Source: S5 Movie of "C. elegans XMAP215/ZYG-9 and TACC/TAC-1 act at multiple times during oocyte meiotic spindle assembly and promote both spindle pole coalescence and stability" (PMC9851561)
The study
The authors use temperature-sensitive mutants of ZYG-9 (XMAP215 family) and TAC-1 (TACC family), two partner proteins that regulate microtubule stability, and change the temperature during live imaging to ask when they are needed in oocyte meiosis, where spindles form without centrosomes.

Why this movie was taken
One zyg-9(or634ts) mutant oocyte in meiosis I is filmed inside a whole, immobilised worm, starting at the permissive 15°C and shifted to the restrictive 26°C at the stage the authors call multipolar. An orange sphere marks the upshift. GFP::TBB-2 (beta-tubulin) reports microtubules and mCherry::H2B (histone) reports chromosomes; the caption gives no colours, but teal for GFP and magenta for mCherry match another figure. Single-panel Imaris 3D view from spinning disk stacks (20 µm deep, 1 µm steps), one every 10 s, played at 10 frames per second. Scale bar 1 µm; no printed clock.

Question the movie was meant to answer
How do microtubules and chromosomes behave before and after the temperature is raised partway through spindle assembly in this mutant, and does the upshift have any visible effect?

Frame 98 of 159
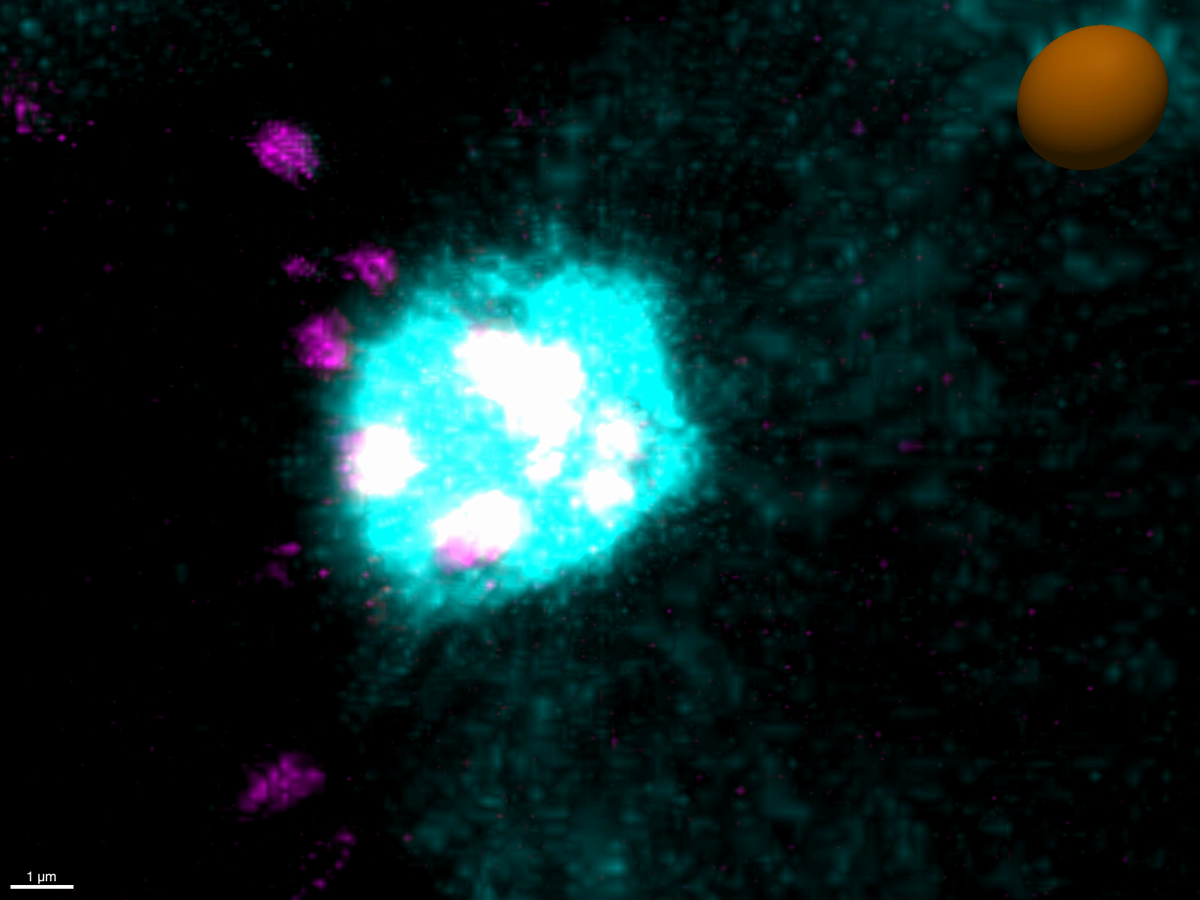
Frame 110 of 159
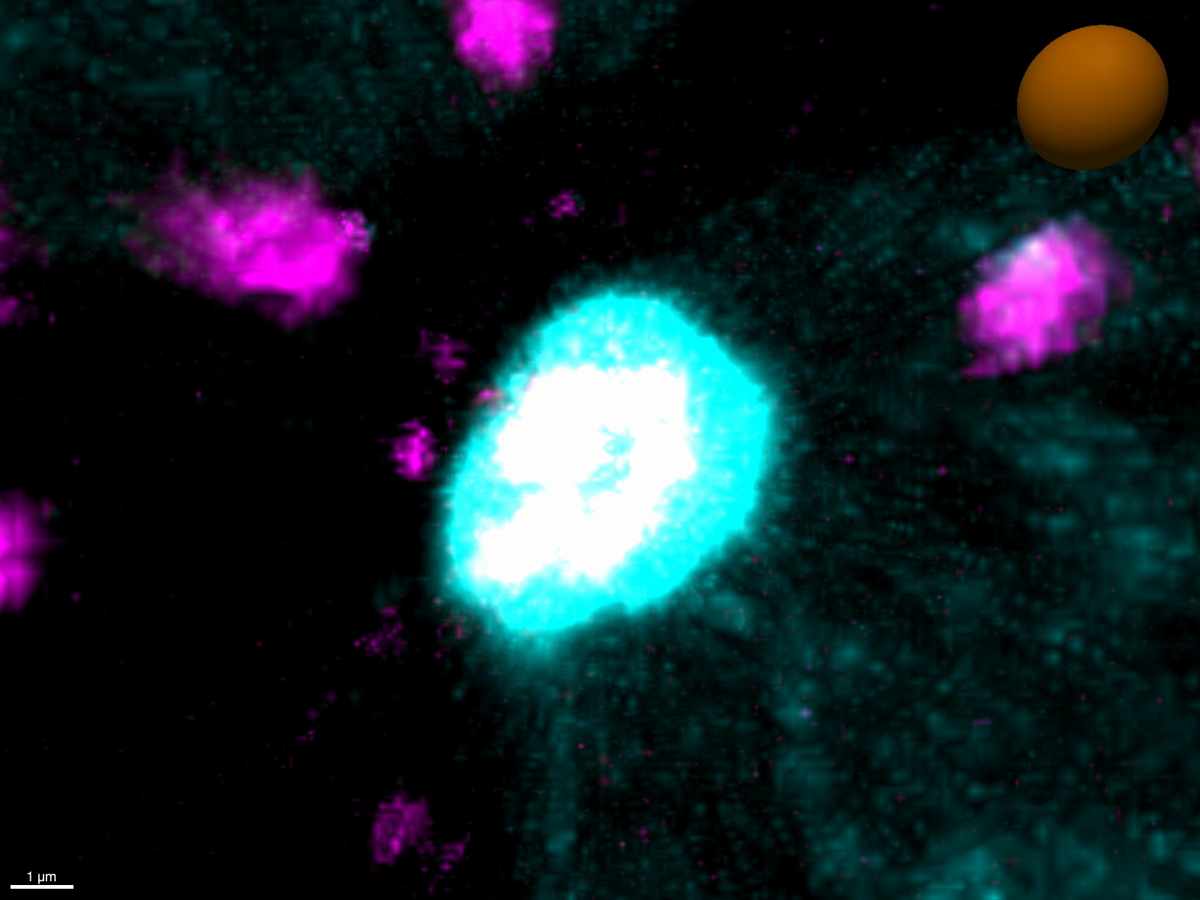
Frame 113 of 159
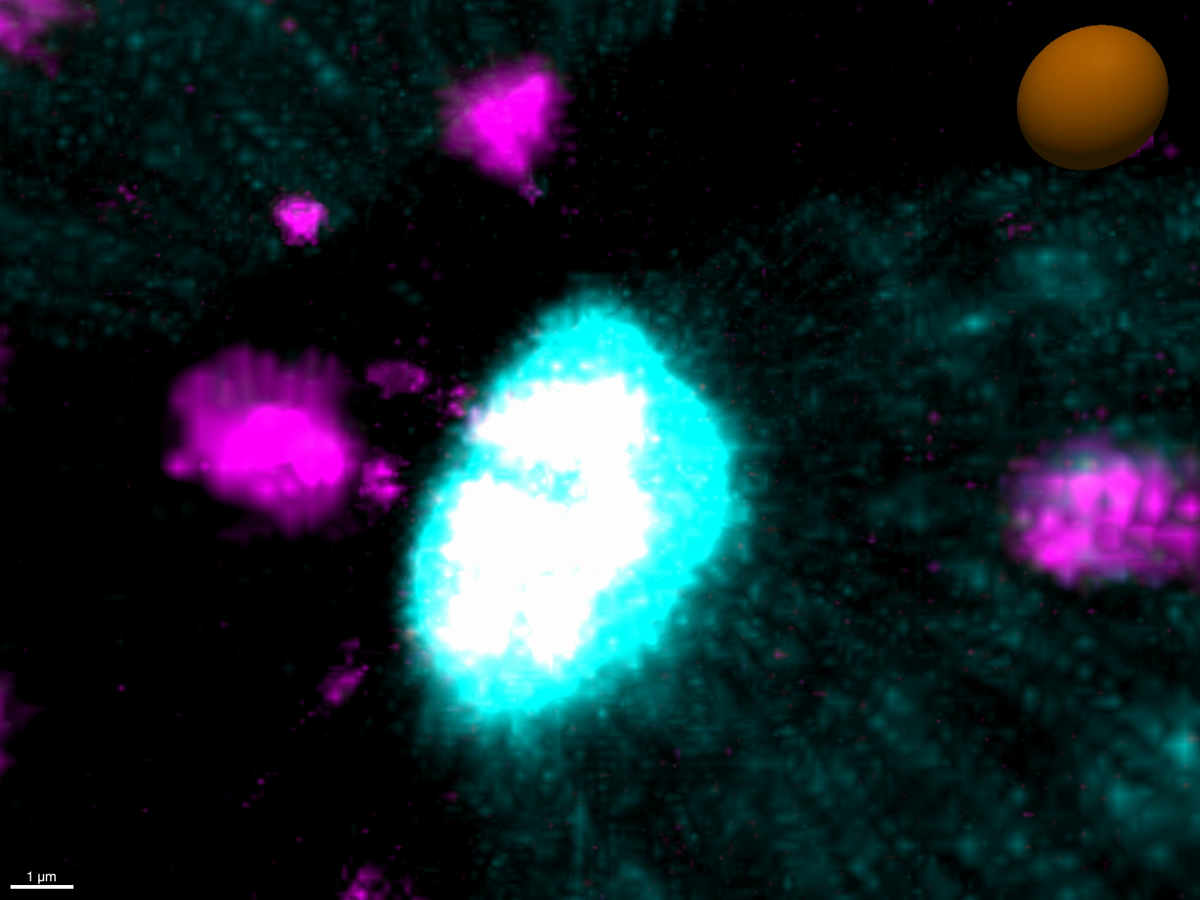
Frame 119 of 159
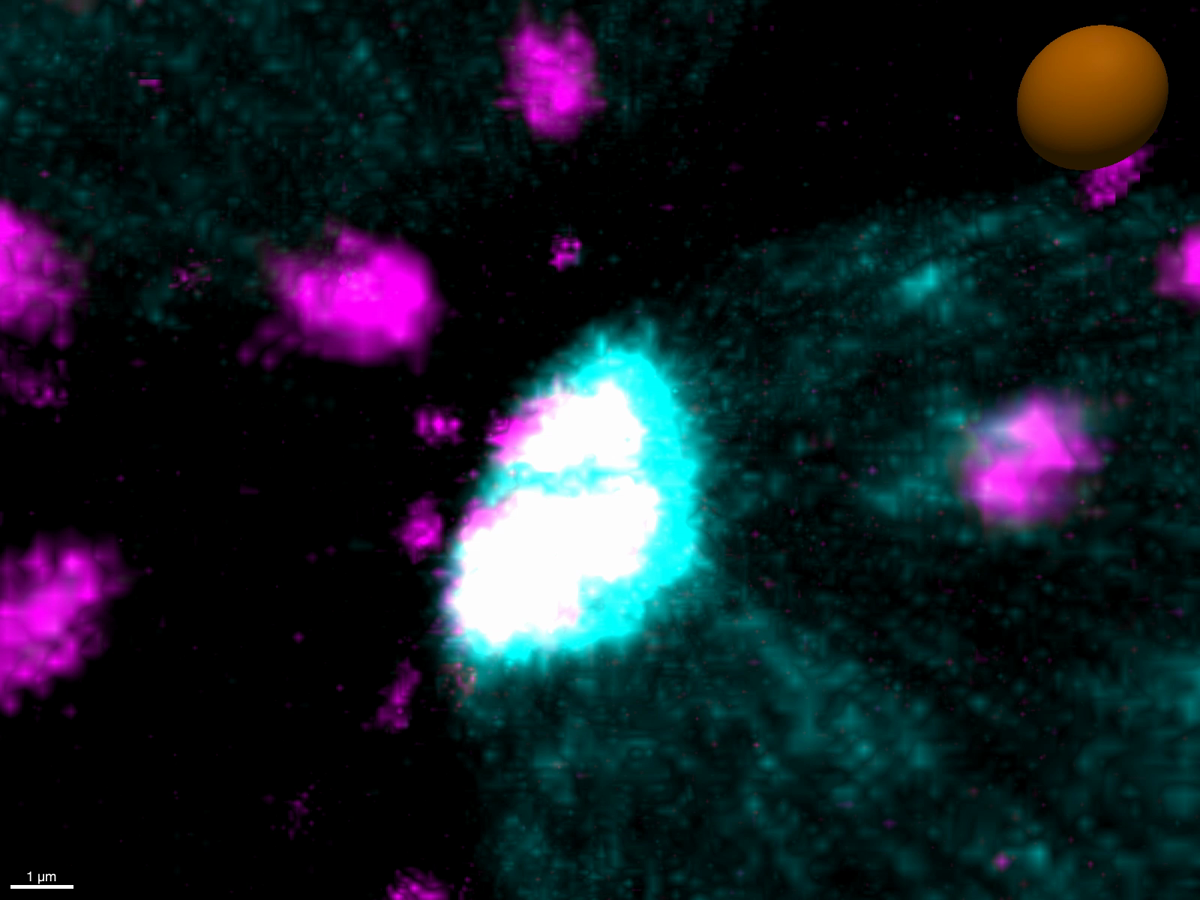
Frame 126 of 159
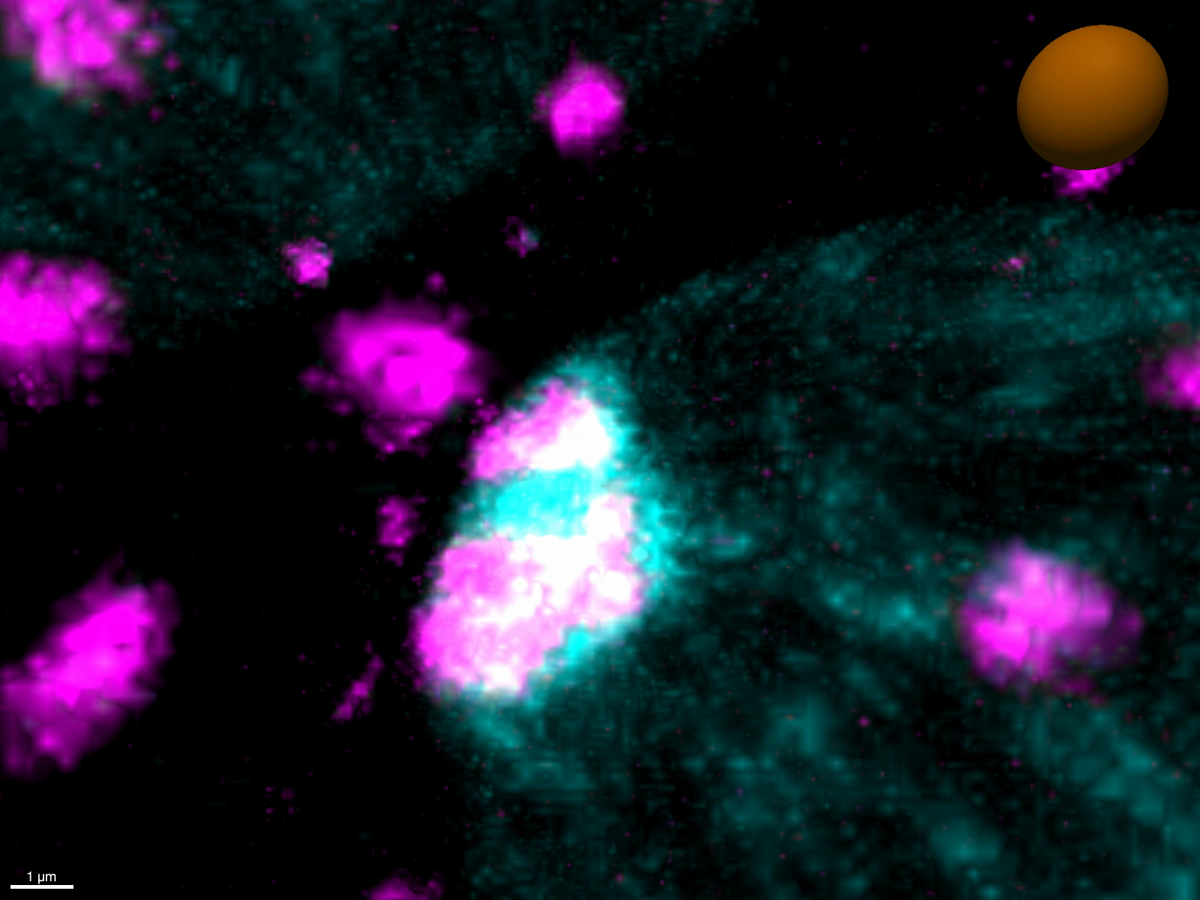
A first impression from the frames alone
The two anaphase groups may be opposite arcs of the ring, so whole bivalents rather than homologues could be partitioned. Seen: at frame 104 the ring has a fused upper patch, a bivalent on the right and two lower bivalents. By 109-110 these form a nearly closed ring around an elongated, tubulin-filled hole. At 113 a bar lies where the upper patch was and a larger group lies where the other bivalents were. The gap between them sits where the hole was, and by 118-126 it holds the tubulin band. Inference: if the view did not turn, the hole opened into the anaphase gap and about two bivalents went one way and the rest the other. That would explain both the imbalance and a central array forming without two poles. My notes instead favoured a turn between 110 and 113, because neighbouring nuclei shifted unequally, and that remains a strong alternative.

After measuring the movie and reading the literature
Chromosome ring opening is not clearly the division gap
In one mutant worm egg whose chromosomes form a ring before they separate, the gap that opens appears to cut through a patch of two clumped chromosome pairs as well as the ring's hole, so the movie does not show whole chromosome pairs being shared out between two sides.

What could not be tested comes first. Whether bivalents (joined homologue pairs) stayed whole needs tracks through the raw z-stacks or a marker between homologues; neither is available. What follows rests on one oocyte in one rendered view.

The first reader proposed that the ring of bivalents at frames 104-110 opens along its hole, its arcs becoming the two groups, so that whole bivalents are shared out. The ring is real. Six bodies can be counted at 84-91. Two fuse into an upper patch, and by 106-109 the set forms a C round a hole that opens leftwards through a slit. From 113 a top bar stands apart from a larger lower group, holding 21-27% of the projected chromatin at 116-126.

The bar does not look like the old upper arc. Between 109 and 112 the slit closes and fades below a left lobe continuous with the upper patch, and the new gap opens above that lobe. A kymograph shows the slit drifting into the lower mass while the gap starts about 50 px away. Registering 107-109 onto 118, in two of two ways, puts the slit inside the lower group and the gap across the former upper patch. That patch had half the chromatin area; the bar has a quarter.

Several measurements go the other way. The hole leads continuously into the gap, and frame 112 registers with its hole beside or partly over it. A quarter is not far from the third expected for two whole bivalents. The view or animal moved at 109-110 and 112-113, one nucleus is still displaced at 118, registration was by translation only, and both channels are clipped.

None of four other movies shows the proposed opening. In one control, a partial ring round a tubulin-filled hole resolves into two similar groups, so the look is not diagnostic. In the one other zyg-9 oocyte opened, the hole fills in and a group detaches from the side.

The paper shows this oocyte in Fig 2C and marks it as three sets, as late frames show, and plots unequal and three-way outcomes. The nearest outside parallel opened is klp-15/16, where homologues come apart in a microtubule ball before chromosomes separate along different axes.

I conclude that this is most likely (about 65%) the reported multipolar anaphase, with the gap crossing the upper patch. Whether that is homologues parting or one bivalent going each way is untested.

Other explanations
1. First reader's reading: the ring opens along its hole and intact arcs go to opposite groups. FOR: hole continuous with the gap; 21-27% is near the 33% for two of six bivalents. AGAINST: slit inside the lower group in 2 of 2 registrations, upper patch straddles the gap, bar has about half the patch's area share; 0 of 4 other movies. About 12%.
2. Weaker form, compatible with the best explanation: some bivalents go intact to one set, but not as ring arcs. FOR: unequal sets. AGAINST: nothing direct; untested, no homologue label. About 30%, not exclusive of the others.
3. Pure projection: the gap already existed in depth before 113 and a tilt revealed it. FOR: jumps and parallax at 109-110 and 112-113; right nucleus still displaced at 118. AGAINST: gap persists at 118, in a view close to 112 for four of the landmarks compared. Tilt surely contributes; as sole cause about 18%.
4. Clipping makes the ring and fusion. Blocky fusion is partly clipping, but bodies, hole and gap persist at high thresholds. About 5%.

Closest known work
Nearest, opened: PMC9851561 (source). Same oocyte; unequal and three-way separation reported; it does not, in what I read, ask whether bivalents split or describe the ring.
PMC5614648 (opened, passages): klp-15/16(RNAi), unaligned bivalents; homologues begin to come apart in an early-anaphase microtubule ball, bundles then form, chromosomes segregate along different axes with aneuploidy. Nearest mechanistic parallel; different gene.
PMC7328010 (opened, passages): zyg-9(RNAi), small spindle-like structures round single or small groups of bivalents. The source cites earlier RNAi work for three sets in about half of oocytes.
PMC9757581 (opened, passages): ZYG-9 removal splits poles; no matching partition result in passages seen.
PMC4481507, PMC10329006: abstract openings only, not opened.
LEFT AS NEW: only the path of the gap through the ring in this one oocyte, a descriptive detail; nothing on mechanism.

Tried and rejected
Tubulin brightness to find poles or midzone at 105-116: fully clipped even with gain reduced. Area as DNA content: clipped, and the lower group grows from about 20,000 to over 30,000 px while the top stays near 5,400-7,800 px, so late ratios are unreliable and may include an overlapping nucleus; the same caution applies to the 50% versus 26% comparison. Full 3D rotation: depths unknown and the animal moves. Following single homologues in S4: not resolvable.

